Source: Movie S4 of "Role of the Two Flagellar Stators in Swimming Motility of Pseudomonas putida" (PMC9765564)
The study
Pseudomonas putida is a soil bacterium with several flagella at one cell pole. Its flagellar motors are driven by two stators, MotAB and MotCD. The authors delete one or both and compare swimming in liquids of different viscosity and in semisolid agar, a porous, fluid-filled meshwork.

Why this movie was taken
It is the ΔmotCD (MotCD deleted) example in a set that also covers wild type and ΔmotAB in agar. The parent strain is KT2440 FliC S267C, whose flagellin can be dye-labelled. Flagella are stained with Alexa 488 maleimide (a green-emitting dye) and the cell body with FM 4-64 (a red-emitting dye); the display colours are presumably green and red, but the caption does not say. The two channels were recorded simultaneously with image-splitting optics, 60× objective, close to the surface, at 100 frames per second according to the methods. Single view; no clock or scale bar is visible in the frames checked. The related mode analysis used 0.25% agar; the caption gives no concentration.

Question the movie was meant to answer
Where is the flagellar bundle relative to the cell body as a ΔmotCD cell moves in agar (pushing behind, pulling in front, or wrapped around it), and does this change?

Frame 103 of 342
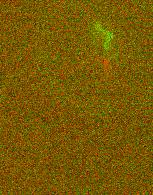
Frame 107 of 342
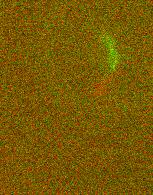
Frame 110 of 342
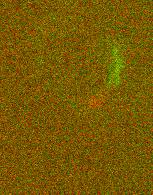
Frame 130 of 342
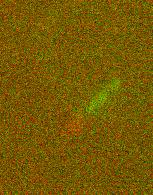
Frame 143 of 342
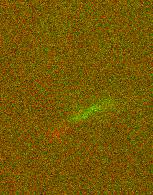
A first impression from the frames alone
The returning cell retraces its curved push route almost exactly, as if confined to one agar channel. Seen: pushing, the cell travels from the first stall, turns through a bend, passes the push-stall region and ends where its filaments collapse (frames 103-195). After the pull and the probable wrapping, its flagellar signal follows the same bent course in reverse (frames 263-342). It stays within a small fraction of the push bundle's length of the earlier track and ends near the first stall. The stretch just before the first stall was also used on entry (frames 44-70), so part of the route is crossed three times. The frame notes do not report this. Inference: the label shows no agar, yet the overlapping tracks may outline a pore. The cell may have entered a blind end, pushed out into another, and returned by the only open path, which would explain stalls that lack a visible obstacle. Known: cells that switch between run and reverse roughly backtrack even in open liquid, so it is the repeated bend, more than the reversal, that points to a channel.

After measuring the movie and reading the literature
Swimming bacterium backs out along its bent path
In soft agar, one soil bacterium that pushed itself round a bend and stopped later came back round the same bend, about one body width to one side of its outward track and with its flagella wrapped around its body; an open passage in the gel would explain this, but the gel was not imaged and other cells with bent paths did not do it.

The deciding tests, imaging the gel or tracking several cells through one place in 3D, cannot be run on these movies, and the bent retrace did not repeat: of four bent returns in agar that I could measure, only this one follows its outward path. The claim is therefore about one ΔmotCD cell.

For that cell the overlap is real but not exact. I followed only the red body, so that neither the channel mismatch nor the changing tuft could create or hide it; tuft bleed is about 2% and scatter at stalls at most about 0.1 µm. Pushing, the cell travels about 17 µm round a bend that bulges 2.8 µm from a straight line and stops where its tuft collapses. It is pulled back along the last stretch, wraps, and swims about 12 µm back round the same bend, turning roughly 80°. Its body stays a median 0.69 µm and at most 1.2 µm from the outward track. A straight return would have missed by 2 µm on average. The return is always displaced to the same side, mostly by 0.5-0.9 µm, about one cell width. Over the main bend the body is equally sharp both ways, but after frame 320 it drops out of focus, so it does not return to the first stall in depth. The returning cell is also 1.6 µm from the entry track.

Is a channel needed? Reversal with rotational diffusion alone gave an equally close return in 0-2.6% of simulations started back along the push and at most 3.6% otherwise. The best physical rival is turning near the glass: P. putida pushers curve right and pullers left. Simulated left-turning returns matched in up to 6.4%. That rival is weakened, not excluded, because wrapped cells near glass swim mostly straight. I infer, at about 0.55, that the gel guided this return. That it was the only open path, or that the stalls were blind ends, is untested.

Nearly straight reversals in agar retraced in 3 of 4 cases, including the wild type in S2, and liquid reversals also stay fairly close. Retracing alone is thus ordinary.

The source paper does not discuss it, though Fig 4D draws a short self-overlapping wild-type path. The 2025 follow-up on the same organism and mutants says cells often leave dead ends by the way they entered and reports a 180° turn-angle peak. What is left is a measured single-cell example of something already expected.

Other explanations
1. Ordinary back-tracking after a ~180° reversal, with chance bends. For: a liquid cell in S1 stayed a median 0.86 µm from its track over 42 µm, and bent agar returns elsewhere do not retrace, so this match may be luck. Against: liquid tracks are nearly straight (bulge 0.5-1.1 µm) and diffusion simulations match in at most 3.6%. Likelihood about 0.15.

2. Hydrodynamic turning near the glass. For: recording is close to the surface; pushers turn right and pullers left there. The main outward bend is to the cell's right in the displayed image, the return to its left. Simulated left-turning returns (radius 5-30 µm) match in 0.1-6.4%, more often than straight ones. Against: the return is wrapped, and wrapped cells near glass swim mostly straight with no curvature bias; the outward track also turns left in its last 3 µm. Image handedness is unverified. Likelihood about 0.15.

3. A neighbouring or different pore that overlaps only in projection. For: one-sided offset and defocus after frame 320. Against: at matched image heights from y 75 to 134 the body is as sharp on return as on the way out (peak 30-41 v 29-36; half-area 167-216 v 170-192 px). Likelihood about 0.13 for the main stretch; favoured after frame 320.

4. Artefact: channel offset, bleed, drift, repeated frames. Same-channel tracking, 2% bleed, no duplicates. Slow drift cannot be checked without a fixed mark, but the body held within about 0.1 µm through stalls of 0.2-0.3 s. Likelihood 0.02.

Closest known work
Nearest: PMC12205082 (opened, passages; Sci Rep 2025; P. putida WT, ΔmotAB and ΔmotCD in agar). Event turn angles peak at 180°, and dead ends and cavities make cells 'leave a trap via the same way through which they entered'. Same: organism, mutant, gel and explanation. Left as new: one labelled cell whose bent outward and return tracks are overlaid and measured, with push one way and wrap the other. In the passages read that paper gives angle statistics, not such an overlay.

PMC5711944 (opened, passages): P. putida modes in liquid, reversals near 180°, opposite wall curvature for push and pull, wrapped mostly straight. Supplies the wall rival.

PMC12820085 (opened, passages): wrapped and back-and-forth motion of Caballeronia in fabricated 1 µm passages; imposed channel, other species.

PMC8648790 (opened, passages): simulated run-reverse polymers in porous media, where reversals help dispersal; no bent retrace in the passages read.

PMC13188907 (opened, passages): 3D tracks of P. aeruginosa in soft agar with run-reverse-pause; no retrace measurement in the passages read.

PMC7326100 (abstract only): jammed E. coli escape 'by backing up in their moving course'.

PMC8092623 (abstract only): P. putida among other species in microfluidic confinement.

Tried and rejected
Green-centroid tracking: rejected as a path measure because the tuft changes shape between modes; red-only tracking replaced it.
Red unmixing: changed nothing.
Depth from tuft sharpness: confounded by tuft shape; replaced by body sharpness at matched image heights.
Shuffled-bend null: p = 0.04, weak.
Wall-turning null: matches up to 6.4%, so this rival is not excluded.
Repeat of a bent retrace in S3 and S1: looked for, 0 of 3. One nearly straight S1 agar reversal also missed, by 2.2 µm.
Literature searches for retracing or blind alleys in gels gave nothing closer.

